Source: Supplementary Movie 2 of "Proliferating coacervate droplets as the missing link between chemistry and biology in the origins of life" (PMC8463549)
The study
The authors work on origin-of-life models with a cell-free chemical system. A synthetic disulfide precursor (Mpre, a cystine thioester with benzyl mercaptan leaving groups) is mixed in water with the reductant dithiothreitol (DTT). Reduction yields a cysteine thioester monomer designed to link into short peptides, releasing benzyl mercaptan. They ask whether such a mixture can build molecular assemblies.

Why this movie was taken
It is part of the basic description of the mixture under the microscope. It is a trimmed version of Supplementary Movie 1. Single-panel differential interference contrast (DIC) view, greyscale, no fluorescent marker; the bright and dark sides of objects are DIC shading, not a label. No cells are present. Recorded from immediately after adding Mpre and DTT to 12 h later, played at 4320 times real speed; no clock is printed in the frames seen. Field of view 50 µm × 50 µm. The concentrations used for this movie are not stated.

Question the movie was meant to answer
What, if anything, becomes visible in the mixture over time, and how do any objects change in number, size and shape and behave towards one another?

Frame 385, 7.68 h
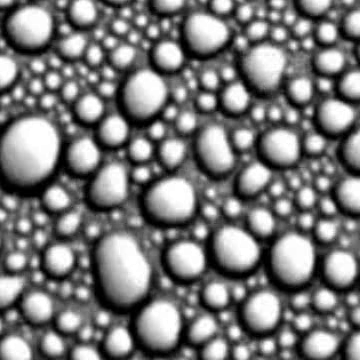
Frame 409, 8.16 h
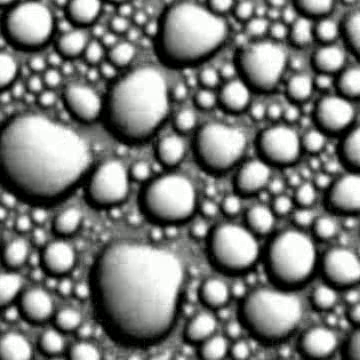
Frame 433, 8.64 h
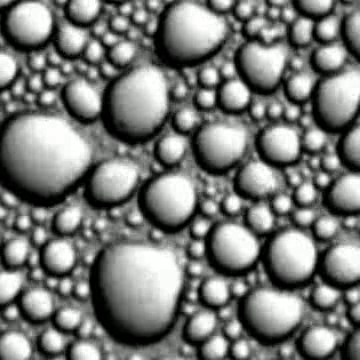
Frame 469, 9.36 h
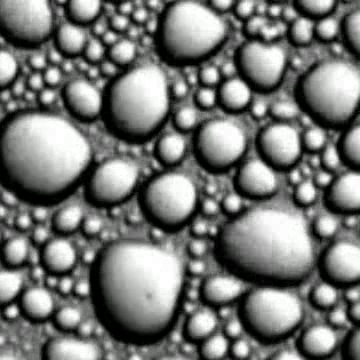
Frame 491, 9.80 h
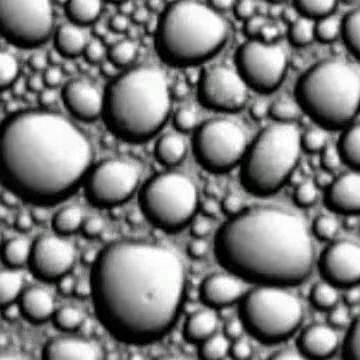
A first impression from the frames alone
Late inclusions seem to lie on the seams where parent droplets fused. The specks in three large droplets each seem to lie within about 2 µm of where two earlier droplets met. In the 12 µm droplet the seam is between the oblong and the droplet below it. In the left droplet it is between the old largest droplet and its right-hand neighbour. In the upper droplet it is toward the small neighbour absorbed at its lower left. Positions were compared by eye between the 7.68–7.88 h stills and later ones. A natural reading is that fusion traps a pocket of the draining water film against the glass. This would give a simple route for droplets to enclose outside medium without membranes. Large droplets have several seams, so chance coincidence is possible.

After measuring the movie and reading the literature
Late droplet pockets often lie on fusion seams
In one recording of a cell-free droplet mixture, 23 of 31 small pockets whose parent droplets could be traced lay within 1 µm of the line where two parents had merged, more than chance predicts, but whether fusion traps these pockets was not tested.

What cannot be shown comes first. There is one recording, no dye, no depth information and no no-fusion control, so how the pockets form is untested. Only their position was measured.

As these peptide-rich droplets merge on the glass, some larger ones later show small pockets shaded opposite to the droplet, suggesting liquid of lower refractive index (inferred). The first reader saw three and proposed that they lie where parents fused.

The record needed correcting. It contains 51 distinct images, each held for 12 frames, and the clock in Movie 1 runs unevenly to 23.08 h, not 12 h. Movie 2 is a crop of Movie 1, so it offers no independent repeat.

Two of the three examples fit by position, both with reservations. The 12 µm droplet's speck is half a micrometre from a seam, but its seams are crowded. The left speck is faint and about 6.5 h late. The upper one predates its neighbour's late merger and is not confirmed.

I picked 43 pockets from the last image before mapping mergers; 31 had a traceable merger. Of these, 23 lay within 1 µm of the seam, against 30% for uniform and 45% for rotated positions; 8 did not. Median distance was 0.53 µm against 1.71 µm, and the effect held at matched depth. Tests on means are weaker, and with one pocket per droplet not significant (p = 0.094). With comparable parents, 20 of 22 lay within 1 µm; with unequal ones, 3 of 9, a split made afterwards. Pockets are not concentrated at first contact, and the original 2 µm criterion scarcely discriminates.

Other counts go against fusion as a sufficient or necessary cause. Of 180 droplets with a detected large merger, 149 show no picked pocket, and 7 of 38 carriers have no such merger. Size predicts carriers strongly, leaving little merger effect at matched size. Pockets become visible a median of about 2.3 h after fusion; apparent growth is partly a shared contrast change. First-image particles could explain a minority.

The paper's Fig. 2d shows the pockets at 27 h without comment in the passages I read; some supplementary figures were not opened. The nearest paper opened, PMC9908939, describes dilute pockets nucleating in large condensates. What remains new is the seam position alone; eight searches found no report of it. Minute-interval confocal imaging with an aqueous dye added before fusion would separate trapping from seeding.

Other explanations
Probabilities overlap, since several causes may act together.
A. Ordinary vacuole nucleation as composition changes, unrelated to fusion (about 35%). For: late appearance; carriers rise with final size (4 of 231, 11 of 92, 19 of 47, 4 of 7); at matched size the merger effect is small or reversed (2 of 68 vs 2 of 163; 9 of 62 vs 2 of 30; 16 of 43 vs 3 of 4). Against: nulls matched for depth and radius should remove a simple centre preference.
B. Chance from many seams (about 15%). Against: nulls use the same seam maps and only the latest merger. For: the one-per-droplet mean test is not significant (p = 0.094), and the 2 µm claim barely discriminates.
C. Pre-existing particles or glass defects (about 10%). 6 of 43 pockets coincide with first-image features against 5% of random points: an excess that could explain a minority. Specks stay nearly fixed in the field, so glass pinning is not excluded.
D. Compression or held-frame artefact (<3%). Specks persist across independent images and in the published still.
E. Tiny interstitial droplets overlapping a parent in projection: not excluded, especially for rim cases such as the upper droplet.

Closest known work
Nearest opened: PMC9908939 (passages). Dilute-phase droplets nucleate inside RNA/PEG condensates when composition changes faster than diffusion; more form in larger condensates, and they grow and fuse. Same: dilute pockets favouring large droplets. Differs: temperature-driven; no fusion-seam location in the passages read.
PMC10275875 (passages opened): vacuoles appear, grow and burst in DNA droplets cut by enzymes. Same: dilute inclusions. Differs: enzyme fragments drive growth; no seam origin in the passages read.
PMC13159163 (abstract only): void nucleation rates in condensates. PMC6189937 (abstract only): review of droplet coalescence including sessile drops; trapping not checked.
PMC8463549 (source, passages opened): shows the pockets in Fig. 2d without comment.
Left as new: only the statistical position of pockets on seams between comparable parents, in one recording. Vacuoles in condensates are known; film trapping at coalescence is a lead from memory, not checked.

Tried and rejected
First tracker (local overlap) missed obvious mergers; weaker effect in the same direction (30 scored, percentile 0.37, p = 0.002; depth-matched p = 0.011; with larger parents only, 19 scored, p = 0.03 and depth-matched 0.069). Replaced by global parent-child assignment after seeing those results. Distance to the contact point: no signal in either version. Parent-ratio split: post hoc. Backtracking locked onto rims or failed for nine pockets, whose first-visible times were set by eye from strips that also show the parents, so not blind; dropping the seven of these among the 31 leaves 17 of 24 within 1 µm. #8 and #32 excluded from the statistics; ten others had no traceable qualifying merger, among them #4 and #6, which look seam-located by eye. Growth laws not attempted: specks are 3-5 px wide and contrast changes between images. Not run: blind second picker, exhaustive pocket detection, size-matched merger test with enough droplets.

